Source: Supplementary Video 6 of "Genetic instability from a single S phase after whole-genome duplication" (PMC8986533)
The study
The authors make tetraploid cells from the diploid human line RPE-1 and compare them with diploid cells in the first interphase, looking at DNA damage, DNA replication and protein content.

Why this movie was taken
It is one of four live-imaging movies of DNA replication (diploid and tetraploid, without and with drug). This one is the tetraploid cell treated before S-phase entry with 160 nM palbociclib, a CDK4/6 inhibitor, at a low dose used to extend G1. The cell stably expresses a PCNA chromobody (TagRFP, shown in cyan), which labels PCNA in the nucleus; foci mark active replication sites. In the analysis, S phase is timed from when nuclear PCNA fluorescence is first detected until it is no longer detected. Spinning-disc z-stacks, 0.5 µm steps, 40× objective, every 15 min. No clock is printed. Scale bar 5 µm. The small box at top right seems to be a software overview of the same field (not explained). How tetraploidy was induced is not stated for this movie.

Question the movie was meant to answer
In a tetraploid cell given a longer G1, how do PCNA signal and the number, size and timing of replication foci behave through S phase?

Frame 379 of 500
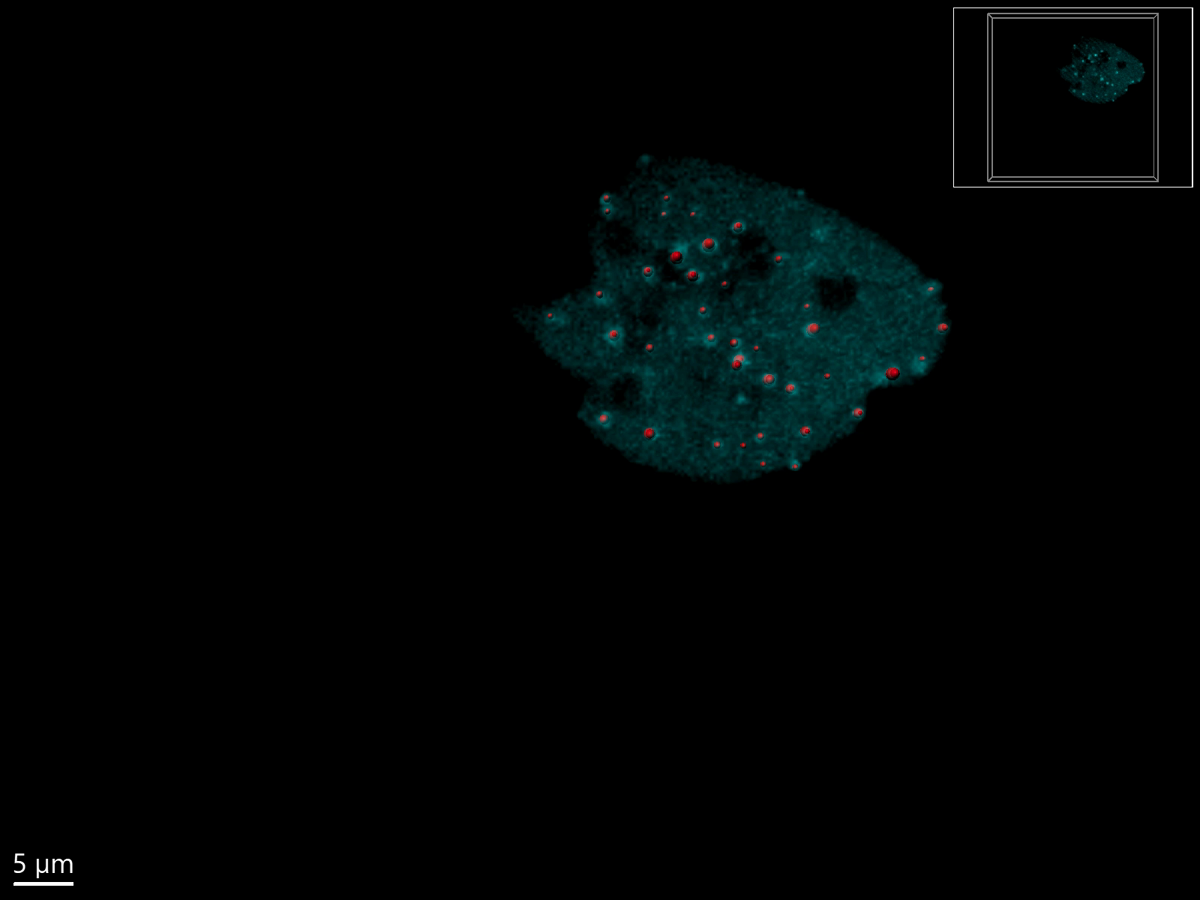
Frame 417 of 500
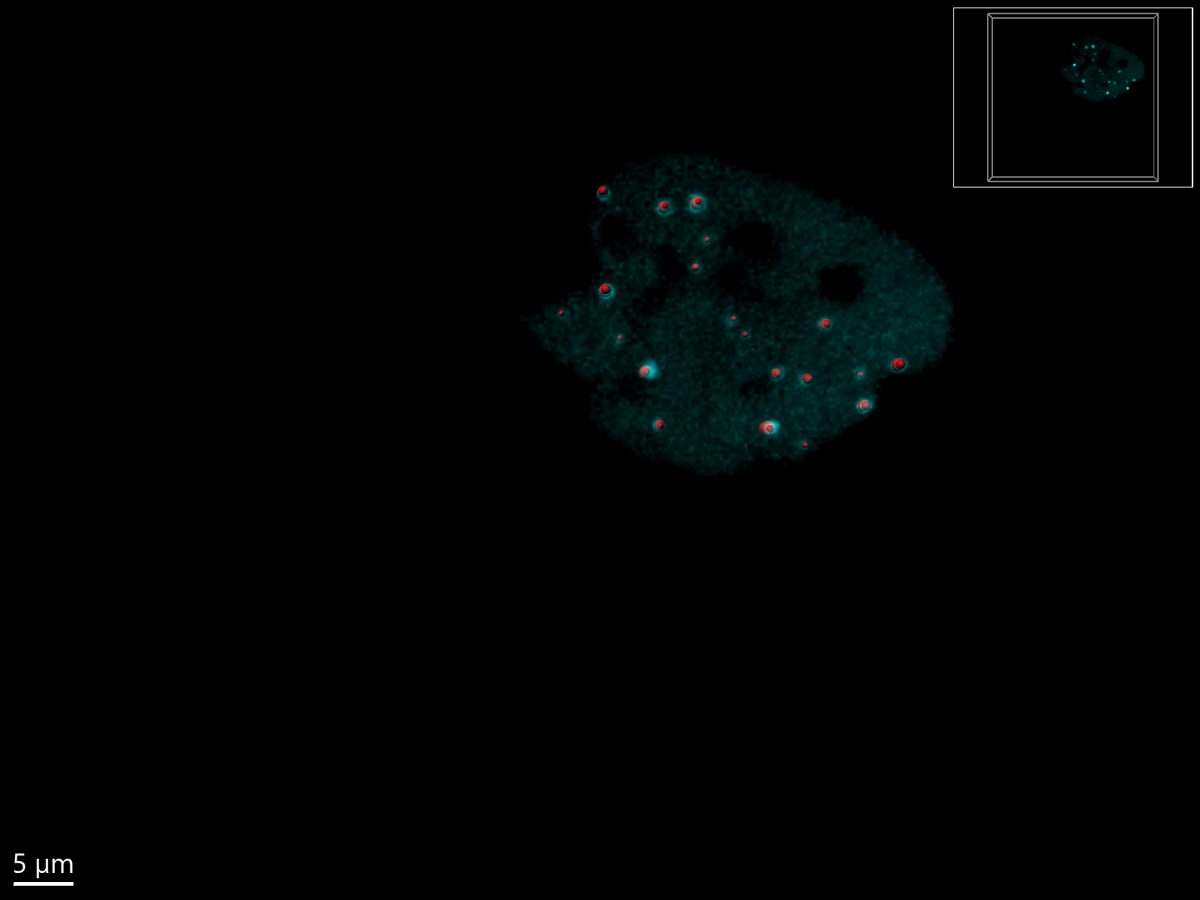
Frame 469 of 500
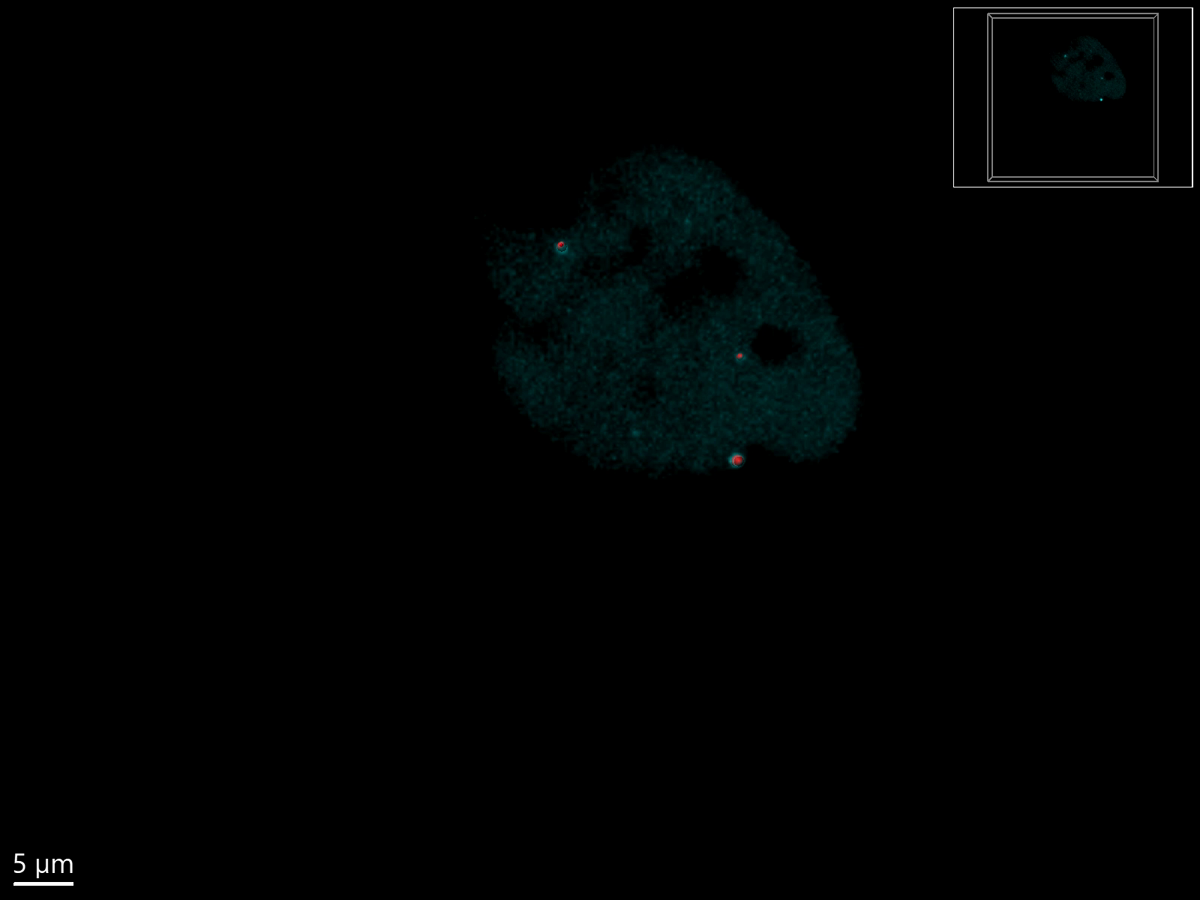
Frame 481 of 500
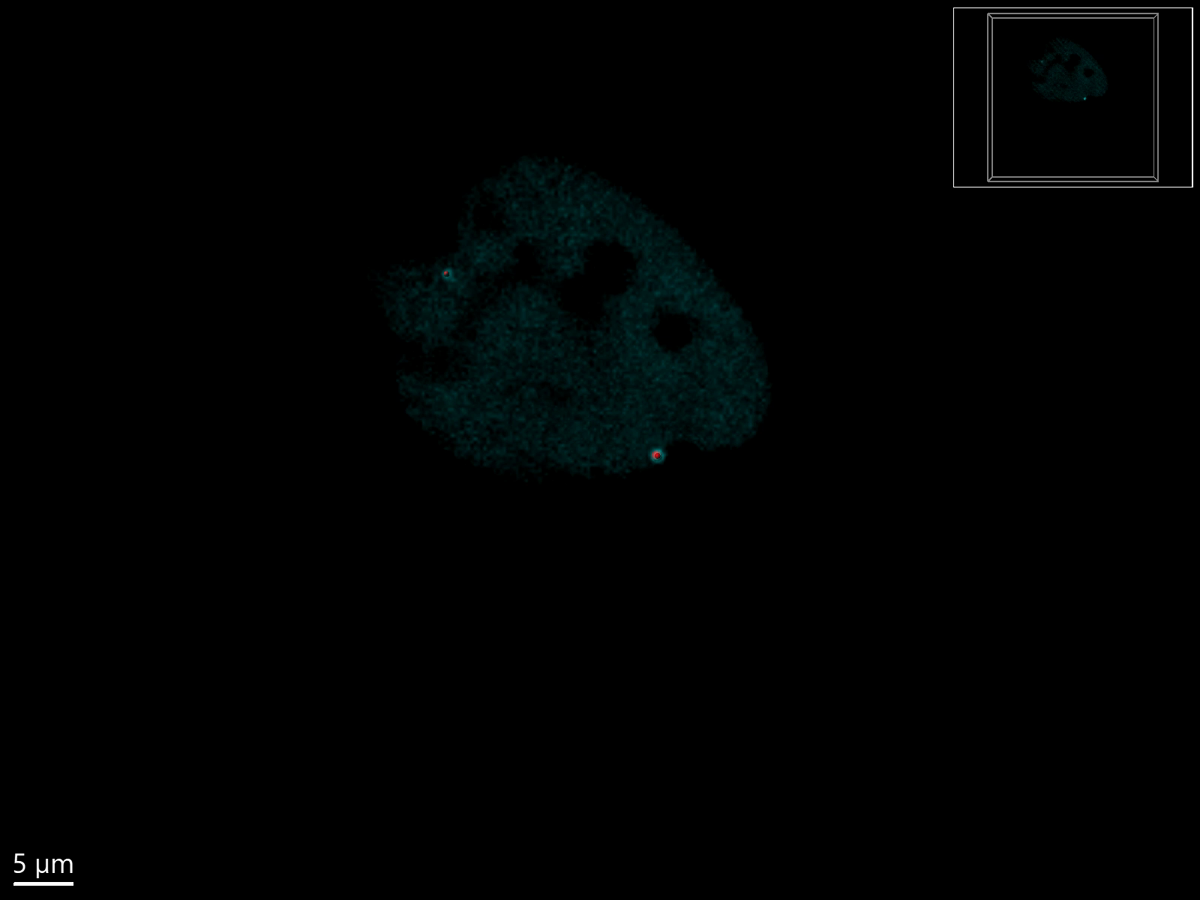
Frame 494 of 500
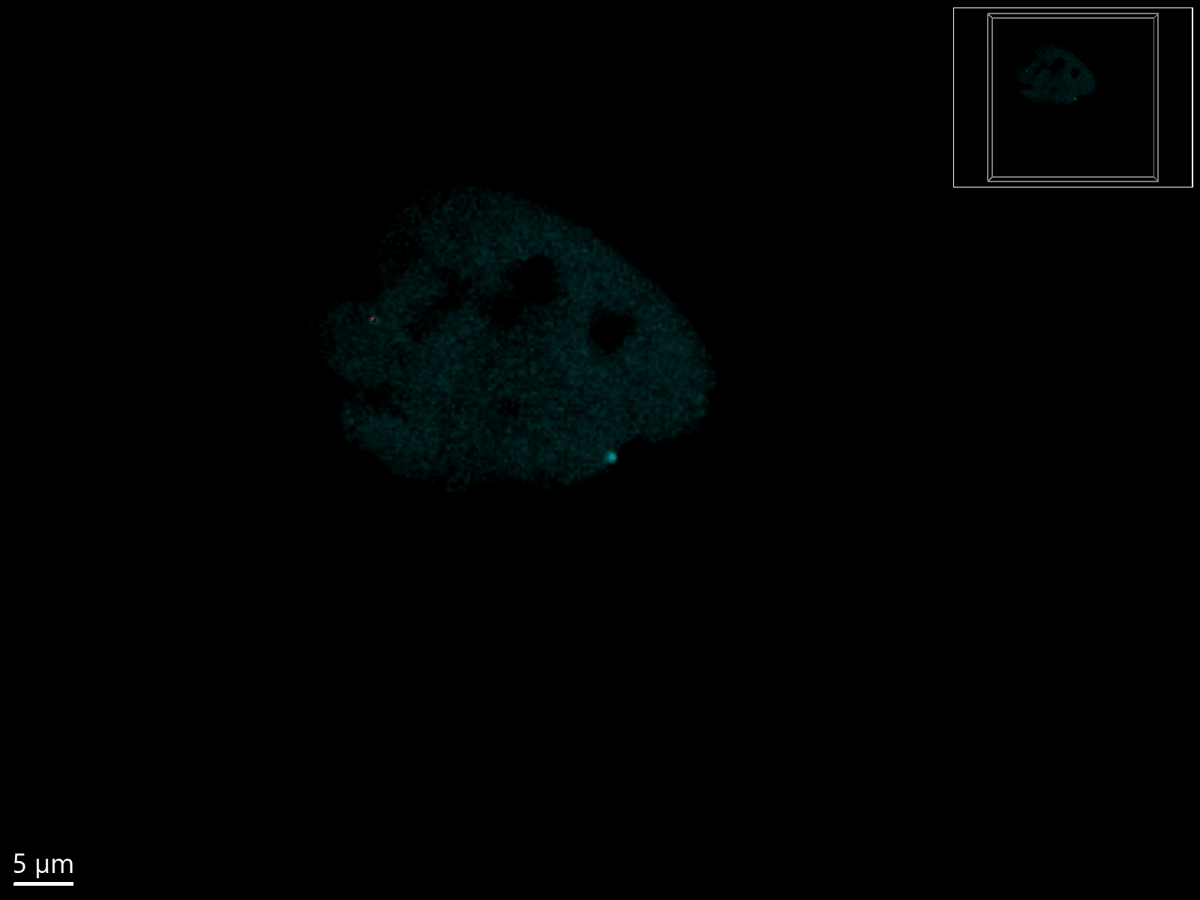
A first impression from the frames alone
The last two prominent PCNA sites both sit at folds of the nuclear outline and brighten over the same period. Seen: around 437-451 the cleft focus and the indentation focus become the strongest in the nucleus while most others fade. Both later decline, the cleft focus sooner. Both lie at concave parts of the outline and keep their relative spacing as the nucleus turns. The indentation is already visible at 113-123, long before the focus dominates. At 395-417 a second focus also lies near the indentation. Inference: lamina-anchored, very late chromatin may collect at envelope folds, or mechanical strain at folds could slow forks or provoke repair. Simultaneous brightening of distant sites suggests a shared nuclear signal or more PCNA available per remaining site. Two sites in one cell could coincide by chance.

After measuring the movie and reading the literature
Last DNA-copying spots do not mark nuclear folds
In this one doubled-genome nucleus, two edge spots of DNA copying outshine and outlast most others, but only one of the two lies in a fold, a third long-lived spot lies deep inside, and the pattern did not clearly repeat in three other cells.

What could not be tested comes first: no z positions, raw intensities, or lamina, damage or sequence markers are available, and only one cell was filmed in this condition. Cause and mechanism are therefore untested.

Late in S phase this tetraploid nucleus loses most PCNA foci and two rim foci come to dominate. This is real in 2 of 2 foci. The inset, free of the red analysis discs, shows the cleft focus rising fourfold to frame 424 and the indentation focus almost threefold to 443. From 424 they are the strongest tracked foci, and the cleft focus fades first. The peaks are 45 minutes apart, and the traces share a slow rise (r=0.70) but not their 15-minute changes (r=0.05). Rise and fall is common: 17 of 24 late tracks peak between their first and last time points. A shared nuclear influence or more free PCNA per site is not excluded, though background falls while these foci brighten.

The fold location holds in 1 of 2. The cleft focus is recessed 2.0-3.4 µm below the convex hull while dominant. The indentation focus is on the convex shoulder of its dent in every measurement from 405 to 491, 1.9-3.4 µm along the outline from the nearest concave minimum. A third focus, about 7 µm inside beside a nucleolus, lasts to 475.

The decisive test within the cell came out against the fold idea, with low power: among 8 rim foci, persistence does not follow hull depth (rho=0.06), curvature (0.01) or distance to a concavity (-0.14). Two random rim points would both lie this near a concavity, one of them recessed, with probability 0.09-0.42. Against my reading, 6 of 8 rim foci lie within 3.4 µm of a concavity, where 31-65% of the outline does, and the two last foci are the brightest of all.

None of 3 other cells clearly repeats it, and only 2 can test it because the diploid outline is smooth. The untreated tetraploid has a deep notch without a clear late focus in it, but two late rim foci near weak concavities. The palbociclib-treated diploid ends with a doublet mostly about 7 µm inside, beside a groove.

The source paper, including Extended Data Figs 6 and 9 and Supplementary Data 1, reports site number, volume and timing, not the position of last foci in the parts read. The nearest known work, PMC3447815, already describes peripheral late foci and scores S phase by the last one; PMC4829660 describes fewer, brighter late foci. The fold association is what would be new, and these counts do not support it.

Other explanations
1. Very late lamina-anchored chromatin collecting at folds (about 8%). For: cleft focus recessed; indentation focus next to a dent; 6 of 8 rim foci near a concavity. Against: 1 of 2 foci convex; no persistence effect in 8 rim foci; third long-lived focus interior; no clear repeat in the 2 informative other cells. Needs lamina marker and z: not possible here.
2. Strain at folds slowing forks or causing repair (about 2%). For: proximity only. Against: as above. Needs a strain, RPA or damage marker: not available.
3. More PCNA per remaining site, or a shared nuclear signal (about 10%; may act together with the main explanation). For: both rise over the same 1-2 h as foci are lost, and peak higher than others. Against: 15-min changes uncorrelated (r=0.05), peaks 45 min apart, background falls from 37 to 23 while they brighten. Not excluded: display values, bleaching and uptake of the free pool are not separable.
4. Rendering artefact: unlikely for brightening (seen without discs in the inset), not excluded for position because z is unknown.

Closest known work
Nearest: PMC3447815 (opened, keyword passages). Same: PCNA chromobody, 4D Imaris tracking; late S phase foci at the nuclear periphery; end of S phase scored by the last focus; cites a few very large foci in late S in GFP-PCNA work. Differs: it says single-focus intensity generally decreased over time, whereas here 17 of 24 late tracks first rise; different cells, sampling (5 min) and no ploidy change.
PMC4829660 (opened, keyword passages). Same: fewer, bigger, brighter foci late in S phase, with clustering. Differs: no fold or outline analysis in the passages read.
PMC6198450 (not opened): timing of repeats, lead only. PMC5933923 (not opened): fission yeast envelope zones for heterochromatin replication, related idea, lead only.
Left as new: only the untested fold association, which the counts here do not support.

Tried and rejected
Main-view spot areas as brightness: rejected, as red discs hide signal. Two inset mappings gave near-zero flux at visible foci and were discarded; the third fits 147 foci to 0.7 inset px. Curvature for interior foci is not meaningful. The left-lobe outline depends on threshold, so three were used. Track 20 was counted as a rim focus in a check only because a dark inlet near it opens at some thresholds; it favours neither side. The cleft track breaks at 462 and continues as track 27; it was joined in a check but not in a check. Linking of faint foci (e.g. track 18 after 449) is uncertain. A check's list for diploid + palbociclib was truncated; a check gives edge and hull distances only. Dim peaks in the other movies include background noise, so the images were used too.

